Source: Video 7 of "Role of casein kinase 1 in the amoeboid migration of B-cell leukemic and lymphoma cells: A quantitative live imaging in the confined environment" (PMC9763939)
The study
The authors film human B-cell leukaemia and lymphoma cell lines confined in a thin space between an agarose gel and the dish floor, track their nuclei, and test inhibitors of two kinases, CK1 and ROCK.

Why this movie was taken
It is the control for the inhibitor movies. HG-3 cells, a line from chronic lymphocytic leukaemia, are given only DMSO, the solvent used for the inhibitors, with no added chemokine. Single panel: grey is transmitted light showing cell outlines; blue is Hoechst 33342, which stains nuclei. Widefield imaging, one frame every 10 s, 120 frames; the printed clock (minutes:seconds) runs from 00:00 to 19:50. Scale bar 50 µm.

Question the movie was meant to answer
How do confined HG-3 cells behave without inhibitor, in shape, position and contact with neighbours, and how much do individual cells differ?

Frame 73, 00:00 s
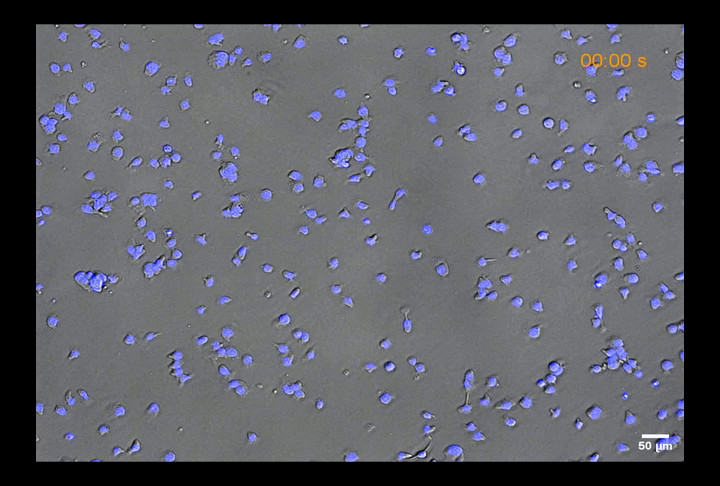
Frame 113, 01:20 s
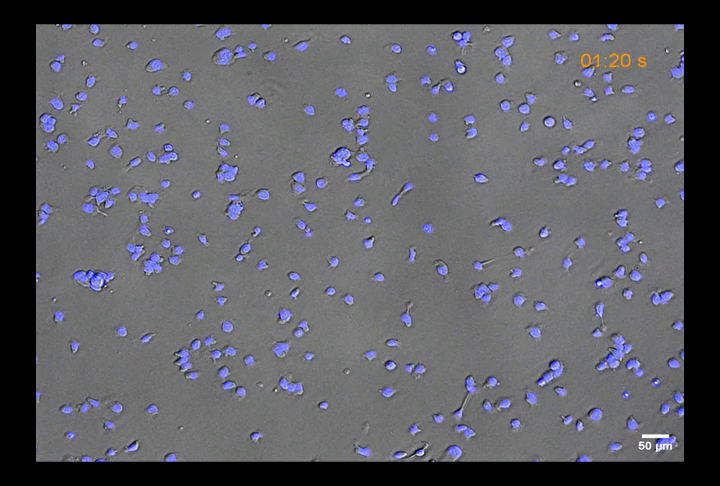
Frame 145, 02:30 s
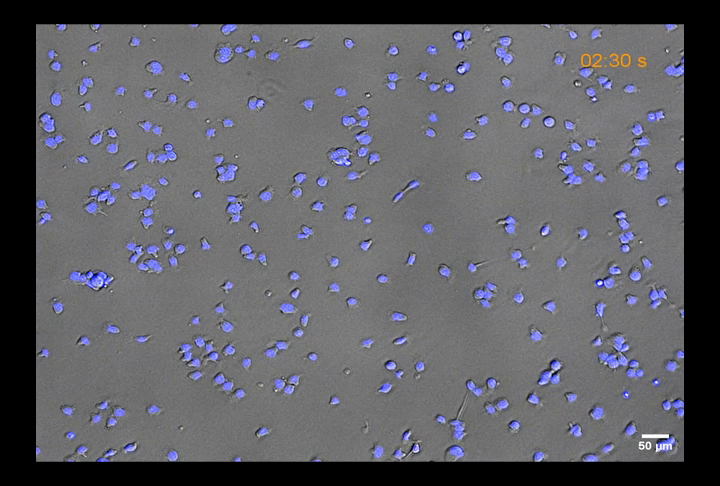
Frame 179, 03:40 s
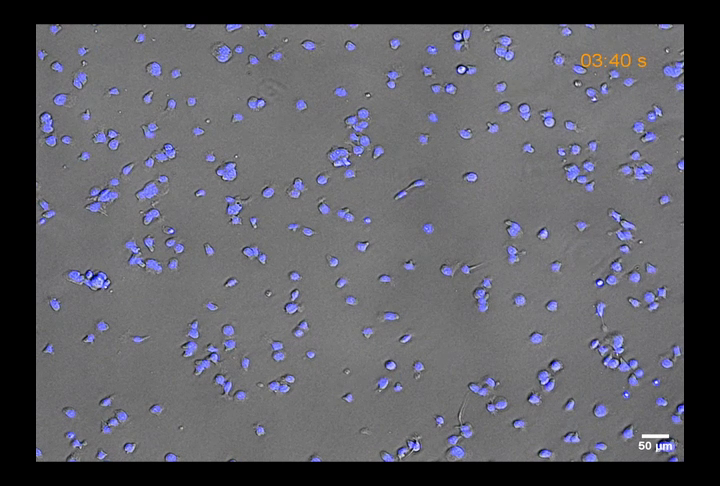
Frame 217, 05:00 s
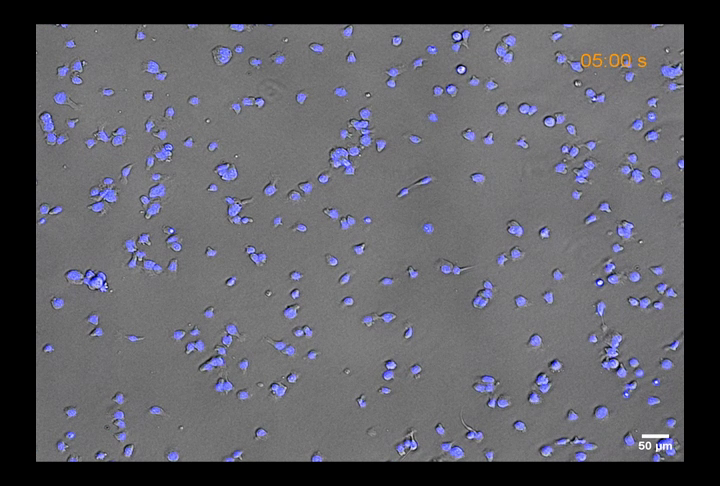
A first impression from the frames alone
Cluster sites persist for 20 minutes although cells enter and leave them. The notes conclude that groups form and dissolve within minutes. The sheets also show a clump or column at nearly the same few positions at 00:00, 04:30, 09:40, 12:00, 15:30 and 19:50, while outlines change and cells visibly join and leave. Inference: there may be two kinds of group, transient encounters and fixed hubs with membership turnover. Hubs could be organised by a few non-motile, adhesive or dying cells, by a sticky patch of the dish, or by locally different gel height. Simple weak adhesion between wandering cells does not by itself predict fixed positions.

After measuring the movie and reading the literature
Lasting leukaemia clumps: some stay, some pass
In one film of confined leukaemia cells, four clumps keep their place for 20 minutes while some cells join and leave; part of the membership stays put, and no clump demonstrably draws in passing cells.

This film shows HG-3 leukaemia cells under agarose with DMSO, as its title card states. The first reader saw clumps at fixed places for 20 minutes although cells entered and left, and proposed fixed hubs distinct from chance encounters.

The main limits come first. Only one dense movie shows this. Nuclei overlap in clumps and my tracks break there. A planted-recruitment control was only weakly detected. The cause of immobility, cell adhesion and the dish surface could not be tested.

The fixed positions are real for 4 of 4 named clumps: each keeps a nuclear-stained core in at least 90% of time points, with no drift or splicing. Two of the four, C1 and C2, hold three or more nuclei in only 51% and 66% of frames. The 'column' is not lasting (27% of frames). Exchange exists: I followed one visit by eye, about two minutes at C1.

Do the same cells stay? At C2, yes: two tracks remain within 20 px of its centre from start to end. At A, C1 and D this is seen only by appearance; the longest unbroken tracks last 74, 86 and 60 of 120 frames, whereas 14 of 17 isolated stationary nuclei are held for all 120. Replacement of core cells there is not excluded.

Do clumps draw in passing cells? Fast cells that come from further than 25 px are at or below chance at 0 of 4 clumps above the null (P = 0.66-0.88). An apparent excess at C2 (P = 0.01) proved to be its two residents. This test undercounts visitors whose tracks break on joining, so it does not show absence of stickiness. Keeping slow tracks and scattering fast ones gives 13.4 persistent sites (10-18) against 14 observed, but scattering all gives 7.6: the slow cells are themselves grouped, which may reflect adhesion. Nuclear area is also raised around A and C2, within the spread of random places.

Two other movies lack such sites but are 3-7 times sparser.

The paper says HG-3 often forms clusters and plots cells that barely move; I found nothing on cluster lifetime. One likely relevant supplementary figure could not be shown. Transient CLL groups are published (PMC3995717). The finding is mostly ordinary: cells that stay, with passers-by. Membrane-labelled, higher-magnification films would settle residence and holding.

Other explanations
1. Clumps hold or attract passing cells (about 25%). For: slow cells are grouped (7.6 null v 14); ring area raised at A and C2. Against: 0 of 4 above chance. The earlier C2 excess (1.96 v 0.54, P = 0.01) was mostly two residents misclassed as fast; without them it is 0.20 v 0.42. The test has low power and is biased.
2. Sticky dish patch or local gel height (about 10%). For: sites stay fixed. Against: no general crowding at the 46 other stationary sites (median ring/far 0.93; their mean is 0.068 v 0.058, slightly above). Cannot be tested without re-imaging.
3. Large, multinucleate or dying core cell organises the clump (about 15%, may overlap with the main explanation). For: appearance of D, A and C2 cores. Against: no death or membrane marker; core size does not predict neighbours (Spearman 0.02).
4. Drift, splice or display artefact (under 2%): checks.

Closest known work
PMC3995717 (Hutchinson 2014; opened in passages) is nearest: primary CLL cells in high-density culture are amoeboid and form transient homotypic groups that separate and re-form; larger aggregates include NLCs and CD4 cells. Same: motile CLL cells making brief contacts. Left as new: only that, in one confined HG-3 film, 4 groups keep their positions for 20 minutes with some exchange. PMC9763939 (source; opened): HG-3 clusters and heterogeneity, no cluster dynamics. PMC6143661 and PMC5704171: abstracts only, LFA-1/ICAM-1 in lymphocyte aggregation and in CLL.

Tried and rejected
C2 as a recruiting hub (P = 0.01): rejected after a check showed that the excess was mostly two residents with extent just over the 22 px cut. My earlier statement that residents are shown at every clump: narrowed to 1 of 4 by tracking. Entry/exit counts and dwell times: 0-5 entries per site, tracks break; not used. Core size as predictor: none. Global hub count: equals null but insensitive. Column: rejected.

